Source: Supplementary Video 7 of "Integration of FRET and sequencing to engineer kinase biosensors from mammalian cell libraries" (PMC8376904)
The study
The authors build FRET biosensors for the tyrosine kinases Fyn and ZAP70 in mammalian cells, and use them to image kinase activity and to test kinase inhibitors in living cells.

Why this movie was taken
It follows compounds over time in live cells, as a complement to a screen read at a single time point. Human HEK293 cells, which lack their own ZAP70, express a ZAP70 self-activating FRET (saFRET) biosensor: ECFP, YPet, a substrate peptide and an SH2 domain, fused to an active ZAP70 kinase domain. Three panels, left to right: TAK-659 (10 µM, the control compound), AZD7762, staurosporine. Colour shows the ECFP/FRET emission ratio, from 0.1 (blue) to 0.4 (red); a higher ratio reports more phosphorylation of the biosensor by the kinase. The printed clock runs from 0 to 79 min, and the word "inhibitor" marks frames after addition; the exact time of addition is not stated. Widefield fluorescence; scale bars 10 µm.

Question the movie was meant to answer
Does the biosensor's ratio, and so ZAP70 kinase activity, change after each compound is added, and how do the three compare over time?

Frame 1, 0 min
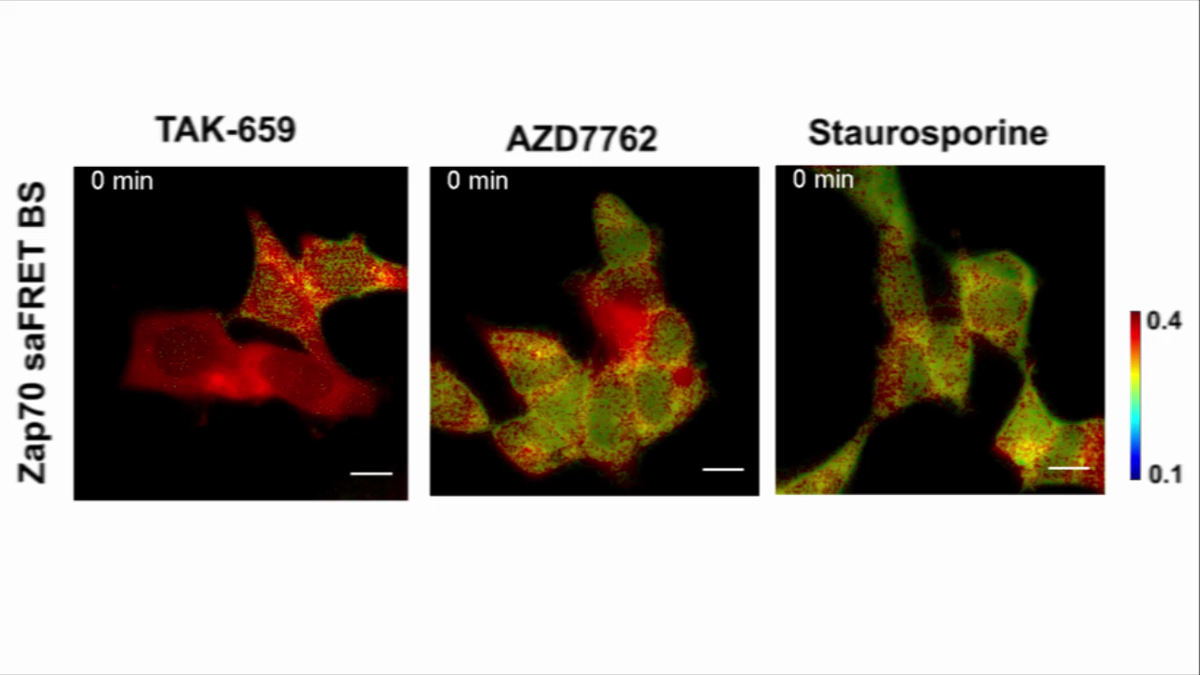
Each HEK293 cell carries a kinase and its reporter in one protein. The fused ZAP70 kinase domain, free of full-length ZAP70's autoinhibitory regions, phosphorylates the tyrosine in the substrate peptide. The SH2 domain then binds that phosphotyrosine, and the refolding weakens energy transfer from ECFP to YPet, raising the ECFP/FRET ratio. The cell's own tyrosine phosphatases should oppose this, so the ratio reports a balance. If a compound blocks the kinase, phosphatases should strip the substrate and the ratio should fall, at a pace that also depends on drug entry and SH2 release. TAK-659 is known as a SYK-family inhibitor, AZD7762 as a checkpoint-kinase inhibitor and staurosporine as a broad ATP-site inhibitor.

No panel is marked "inhibitor" yet, so this is the baseline. The biosensor is already substantially phosphorylated, with ratios from the middle of the scale upward, as expected without receptor stimulation. The cells differ: two or more in the TAK-659 group sit near the top of the scale, while most in the other groups are intermediate, apart from one very high, possibly rounded cell before AZD7762. Expression level or phosphatase activity may explain this. Each group is therefore best compared with its own start; fine speckling is probably ratio noise, not local signalling.

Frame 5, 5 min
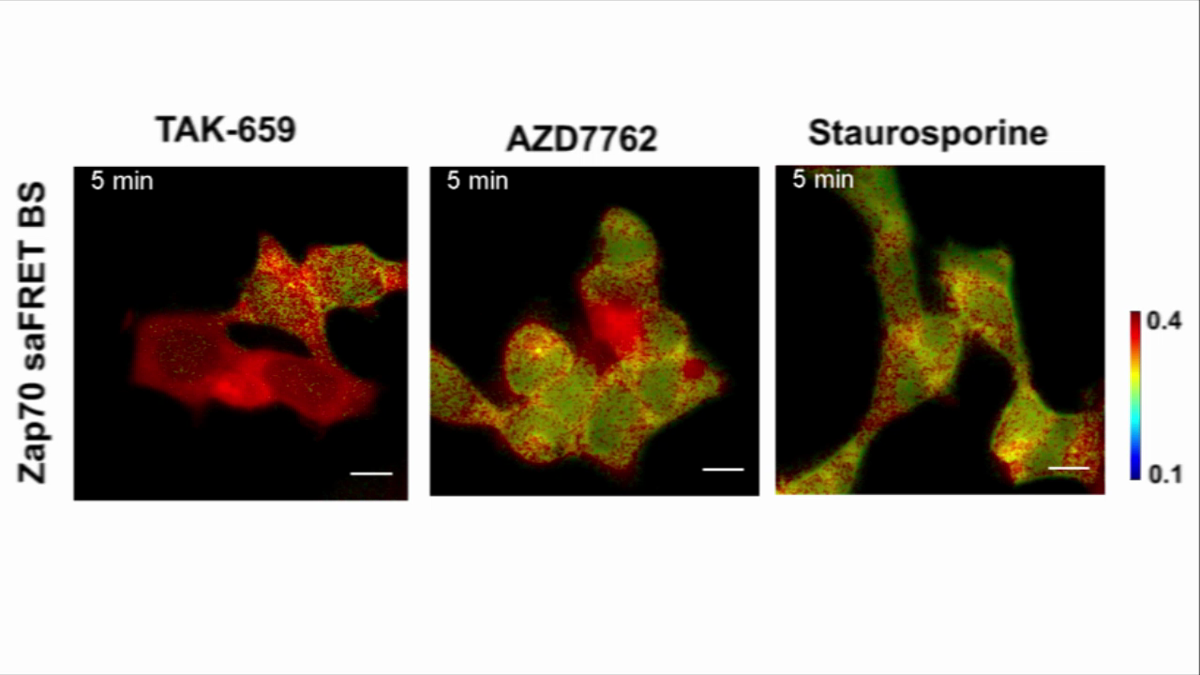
The biosensor is holding its phosphorylation near steady state, with the fused kinase probably adding phosphate about as fast as phosphatases remove it. No panel is marked "inhibitor" yet. Over five minutes the high-ratio cells in the TAK-659 group stay near the top of the scale, as does the very high cell before AZD7762, and most others stay intermediate. The upper TAK-659 cells may read slightly lower, but the shift is within the speckle. The differences between cells therefore persist, as expected if each cell has its own balance point.

The cells themselves are moving. In the AZD7762 group, one cell withdraws its pointed process and becomes rounder, while a neighbour broadens its thin link to the cluster; an upper TAK-659 cell also shortens its tip. This is probably ordinary actomyosin-driven protrusion and retraction. The retracting cells show no clear ratio jump, so shape change alone need not imitate a drug response, and later rounding cannot automatically be blamed on a compound.

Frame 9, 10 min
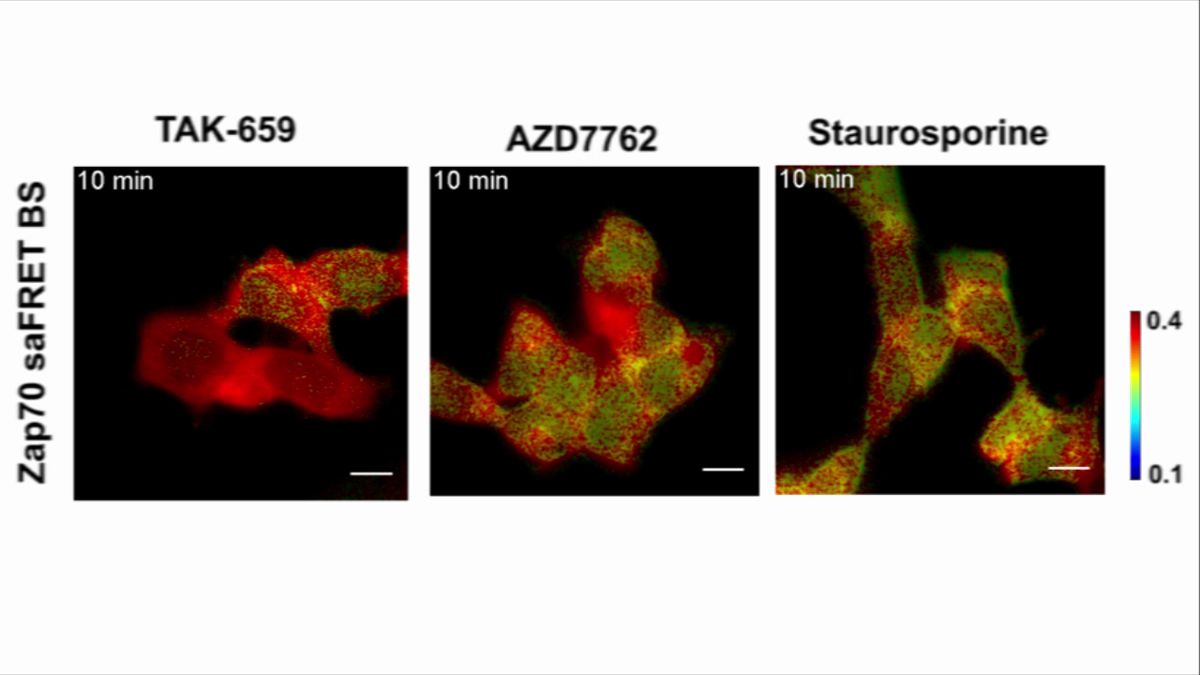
The biosensor stays phosphorylated at ten minutes, and its ratio creeps up in all three groups, none yet marked "inhibitor". Averaged over the cells, it rises from about 0.32 to 0.33 in the AZD7762 group and from 0.30 to 0.32 in the staurosporine group, where the elongated cells show it best; the upper TAK-659 cells rise too, while the brightest TAK-659 pair is already beyond what the scale can show. This is the opposite of inhibition. A small gain in net phosphorylation is possible, but three separate groups rising together points rather to a shared imaging cause, such as YPet bleaching faster than ECFP, so any later fall should be judged against this drift.

The cells keep remodelling. The AZD7762 cell that had rounded up is pointed again, so its rounding was reversible, not the start of detachment or death. A cell at the cluster's edge pulls in its blunt tip and extends a thin protrusion beside it, and the upper TAK-659 cell's tip continues to shorten. This fits continuing actin-driven protrusion and retraction.

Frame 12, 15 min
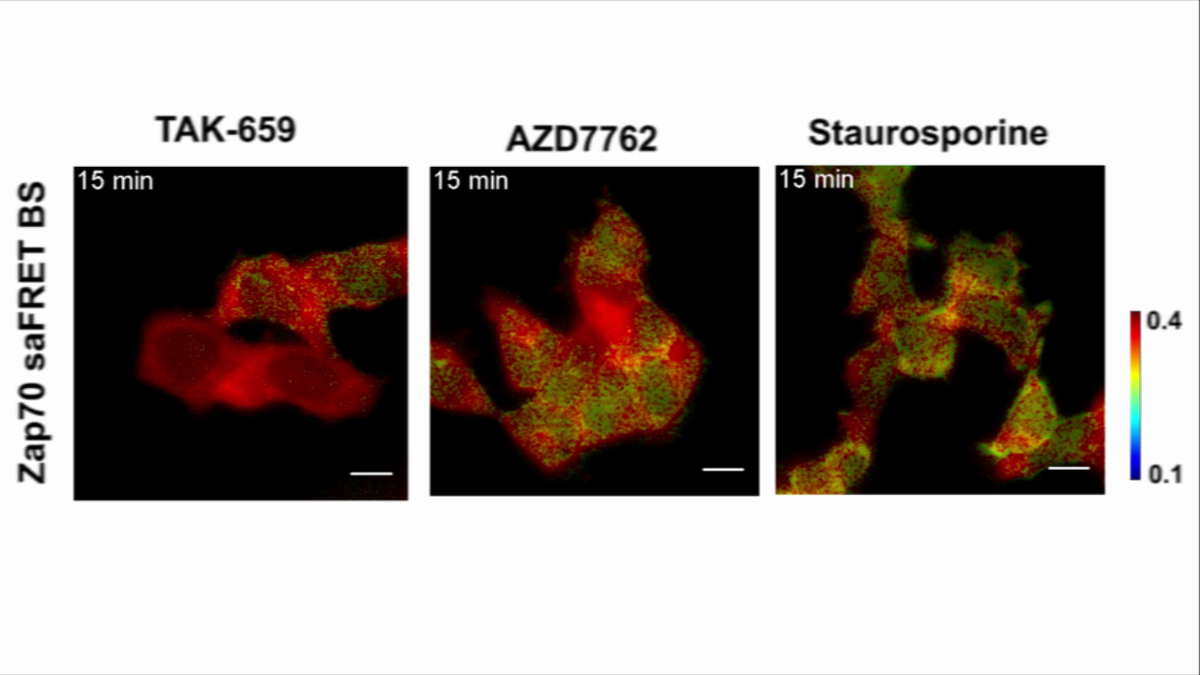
The cells in the staurosporine group abruptly reorganise their edges while their biosensor stays phosphorylated. Long, smooth, taut borders become lobed and ragged, the elongated cells pinch into narrower segments, and small protrusions appear along their margins. So broad a change within five minutes suggests altered actomyosin tension, cell shrinkage or membrane ruffling. In HeLa cells staurosporine starts to shrink the cell within 2–5 minutes (PMC3430301), so the drug could act this fast, but this panel is not yet marked "inhibitor"; spontaneous remodelling or disturbance of the medium could also explain it.

Their ratio has not fallen; at about 0.32 it is the same as or slightly above that at ten minutes. The lower values at some new tips may be artefacts of thin, moving edges rather than local kinase loss.

The AZD7762 cells also remodel: the uppermost cell and one at the side grow sharper points, while the thin protrusion opposite is withdrawn. Their ratio climbs again, to about 0.34, and the upper TAK-659 cells rise with them, so the upward drift continues and no group shows inhibition. The TAK-659 cells change shape least.

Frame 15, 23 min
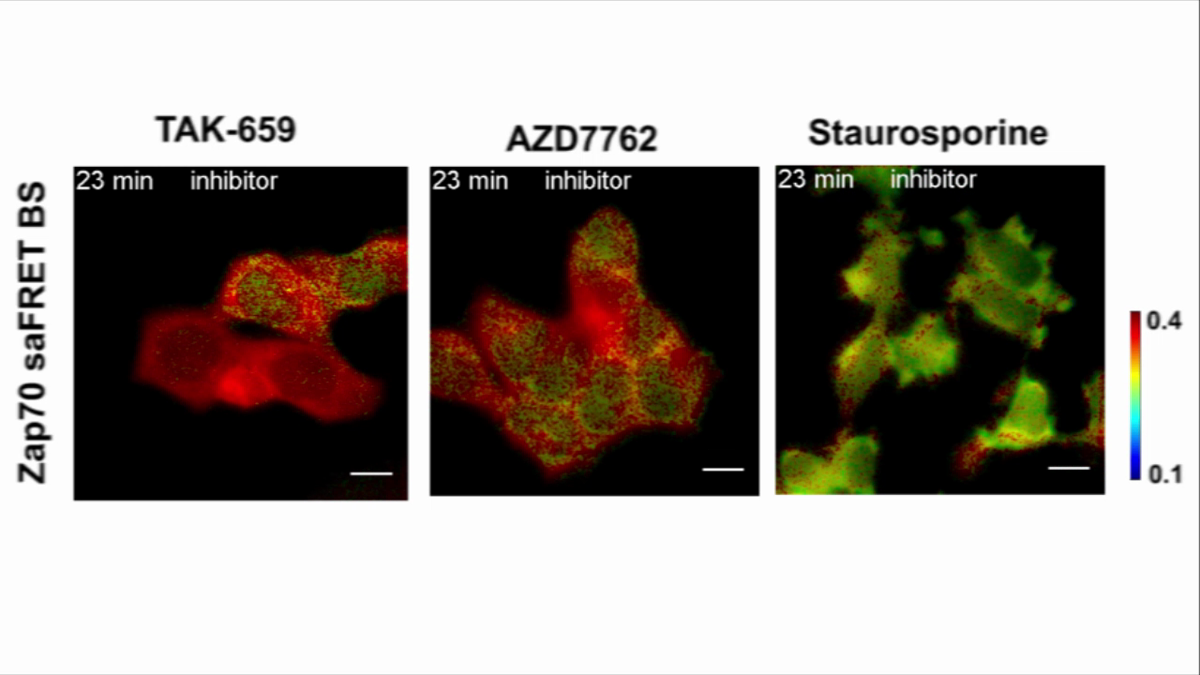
Staurosporine is shifting the balance toward dephosphorylation. With all groups now marked "inhibitor", the mean biosensor ratio in that group falls from about 0.32 to 0.28, below its own starting level of 0.30, across nearly every cell body. Staurosporine is known to sit in the ATP pocket of the ZAP-70 kinase domain (PMC4608720), so it probably blocks the fused kinase directly, phosphatases strip the substrate and the SH2 domain lets go. It could also act partly through other kinases. The drop opposes the earlier upward drift, so faster YPet bleaching cannot explain it. Thin tails that still read high may reflect weak signal.

The same cells retract into separate, spiky bodies joined by thin strands, consistent with staurosporine's known disruption of actin. This continues the ragging seen at 15 minutes, so the drug may have arrived before the label, but the movie cannot settle that.

The TAK-659 cells show no clear fall below their starting level, although the brightest pair lies beyond the readable top of the scale and could hide one. The AZD7762 cells also stay high, at about 0.34; their points blunt into rounder lobes, but the cluster holds together.

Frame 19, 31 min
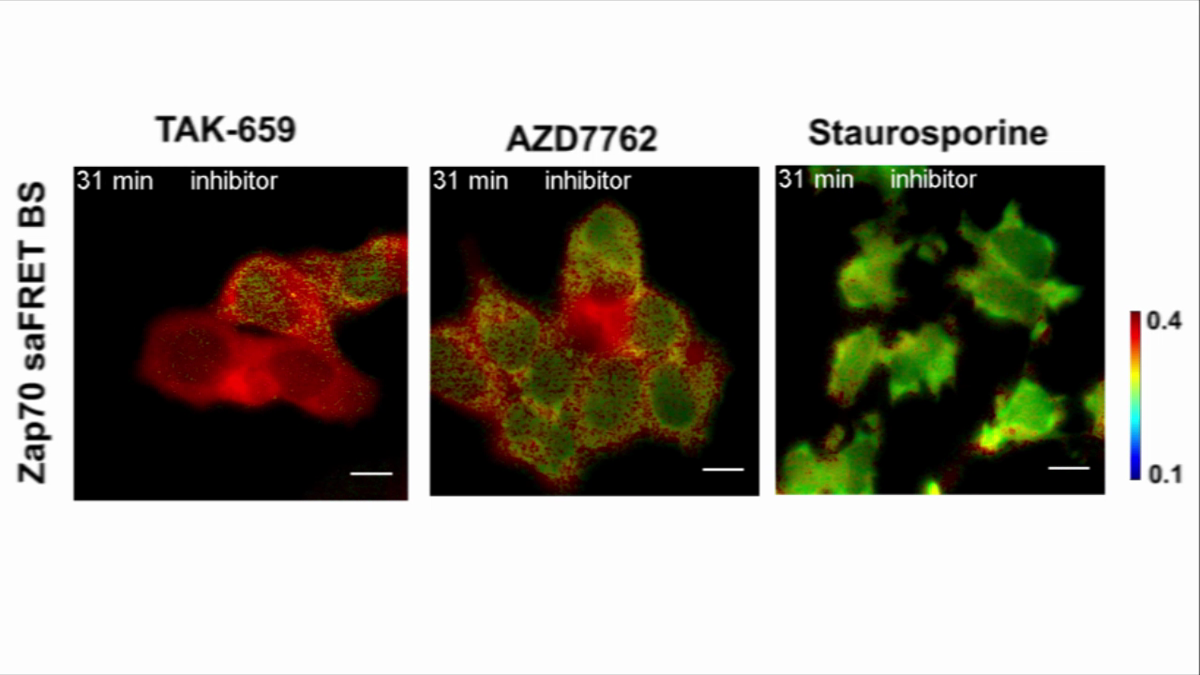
Staurosporine keeps the balance tipped toward dephosphorylation: the biosensor falls another step, from about 0.28 to 0.26, more evenly through the cell bodies and with fewer high-ratio speckles. This step is smaller than the first, as expected if most of the kinase is already blocked and phosphatases are working through the remaining substrate. The cells also continue to retract. The neck joining two neighbours thins to almost nothing, and bodies become more angular and spiky, probably because weakened actin lets the edges collapse onto the remaining attachments.

The AZD7762 cells now show a modest fall, from about 0.34 to 0.32, clearest in the uppermost cell and over several nuclei, while their edges and the very high central cell stay near the top. This only returns them to their starting level, so partial or slower inhibition, direct or indirect, is likely but not yet proven. These cells also begin to spread: the cluster covers more ground and the nuclei stand out larger and more clearly, as if the cells were flattening, and one extends a thin spike. That is the opposite of the retraction under staurosporine.

The TAK-659 cells barely change. Their brightest pair remains at the top of the scale, so strong kinase inhibition is not yet evident there.

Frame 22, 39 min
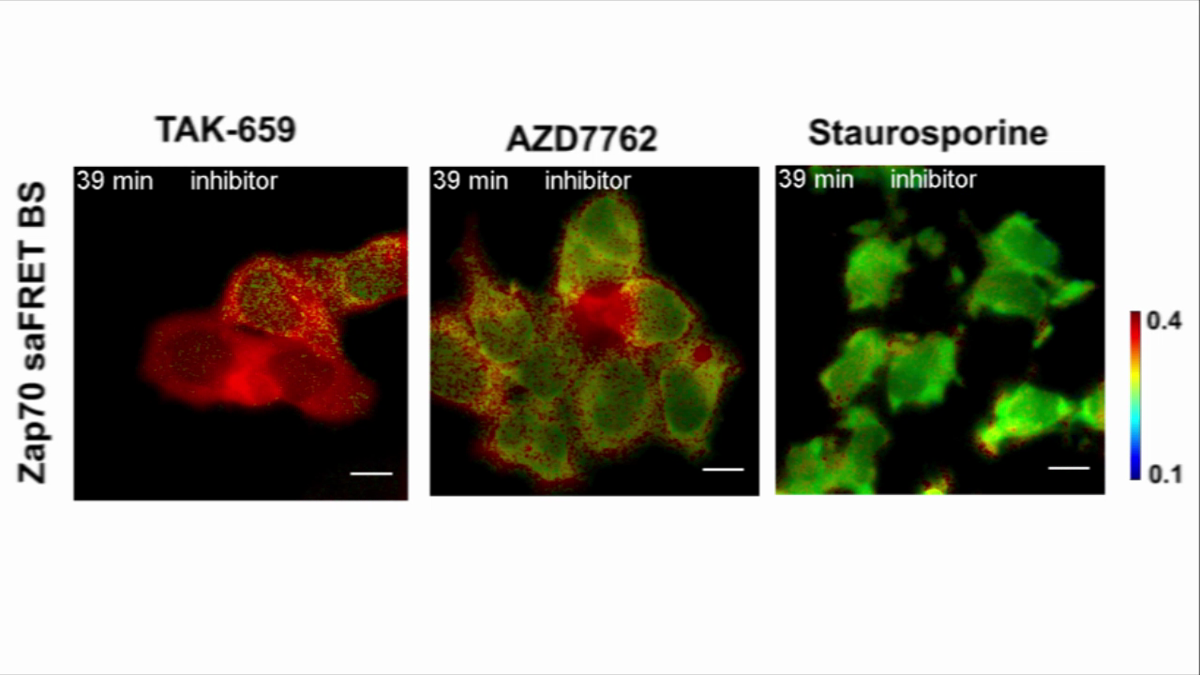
The AZD7762 cells now confirm the decline suspected at 31 minutes. The biosensor ratio falls further in the uppermost cell and across most of the cluster, reaching the cytoplasm as well as the nuclei, and its mean of about 0.31 is now below the level at the start. The fused kinase is probably being partly inhibited, directly or through another pathway, so phosphatases gain ground slowly. The very high central cell stays near the top of the scale, so the response is uneven or hidden there by the display limit; it also looks smaller. Its neighbours keep spreading over more ground, so the falling ratio here goes with flattening, not with retraction.

Staurosporine lowers the ratio a little more and makes it more uniform between cells, as expected when little phosphorylated substrate remains. These cells pull in many spikes, leaving blunter bodies with small islands beside them, perhaps protrusions still joined by strands too thin to see. The pair with the thinning neck now meets along a broader contact, so that thinning did not lead to separation.

The TAK-659 cells hold steady, including the upper ones whose values lie within the scale, so clipping alone cannot explain the missing fall.

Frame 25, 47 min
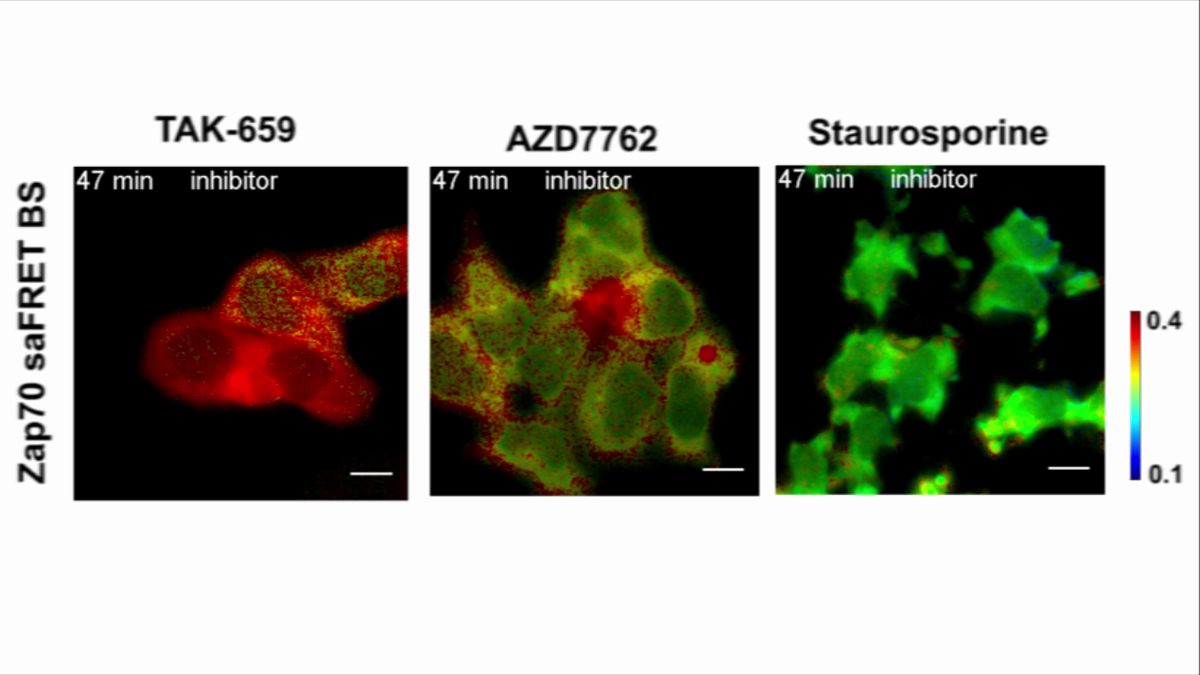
Staurosporine has brought the biosensor close to a new, low steady state: the ratio edges down only slightly more, most visibly in the paired cells at upper right. With most of the substrate probably already dephosphorylated, little is left to lose. The very low rims there are more likely misaligned signal at thin, moving edges than local kinase loss. These cells are still remodelling: one blunt body becomes star-shaped, so the spike withdrawal at 39 minutes was not a lasting step. An island above it now joins the cell as a lobe, and two others are linked by a fine strand, supporting the idea that islands are remnants of protrusions rather than shed fragments.

The AZD7762 cells fall a little further, mainly in the uppermost and right-hand cells, consistent with slow, partial inhibition. A gap opens between neighbours, suggesting local retraction, while the very high central cell persists with a more ragged outline.

The TAK-659 cells remain essentially unchanged, so effective inhibition of this fused kinase is still not visible.

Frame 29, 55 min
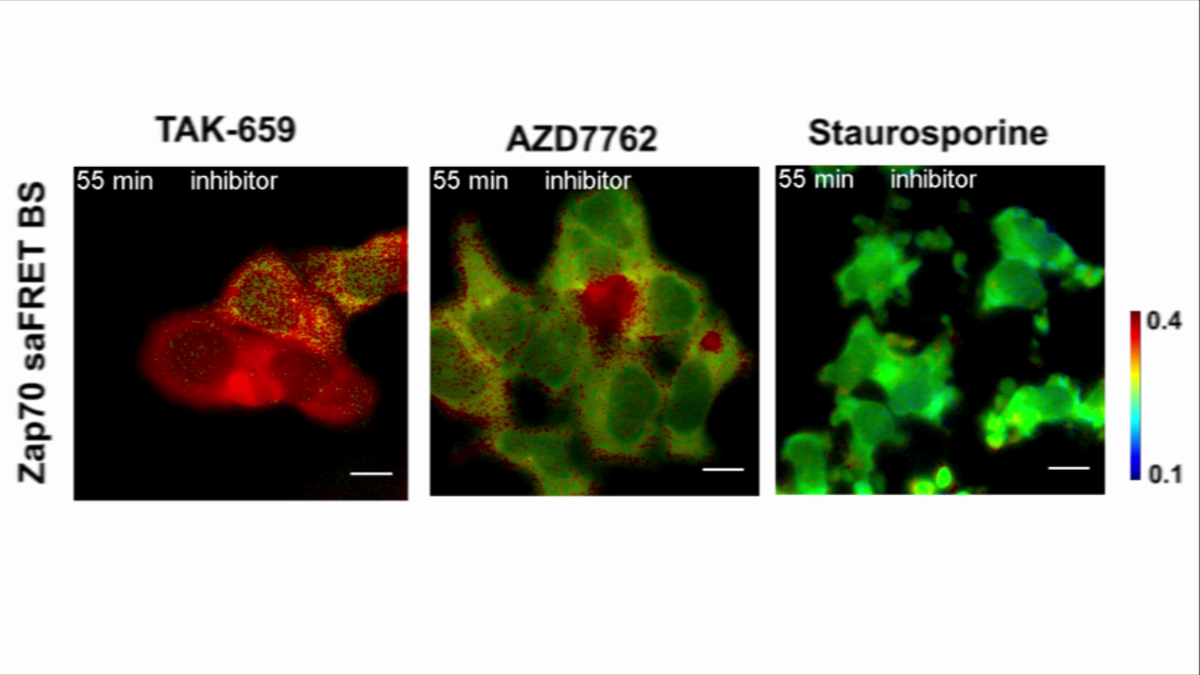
AZD7762 is still tipping the biosensor toward dephosphorylation, and it now separates clearly from TAK-659. The ratio falls again across most of the cluster, to a mean of about 0.28, and the cytoplasm loses many of its high-ratio speckles. Such a slow decline fits partial inhibition or gradual drug entry, with phosphatases only slightly outpacing the kinase. The very high central cell becomes more compact but does not fall with its neighbours. It may be a dying or autofluorescent cell whose ratio no longer reports the kinase.

The gap within the AZD7762 cluster widens as neighbours retract, a second gap opens near the very high cell and its small round companion, and a cell at the edge stretches into a longer point.

Staurosporine cells are near their floor, with hardly any further drop. Their edges keep changing: the star-shaped cell's arms become shorter and blunter, and an island rejoins the upper paired cell as a tail, again suggesting a remnant protrusion. At the lower margin, bright, smooth, rounded bodies now lie side by side. They look like large blebs or pieces of a rounded cell, so one cell may be starting to die, though most of it is outside the field.

TAK-659 cells remain high, without visible inhibition.

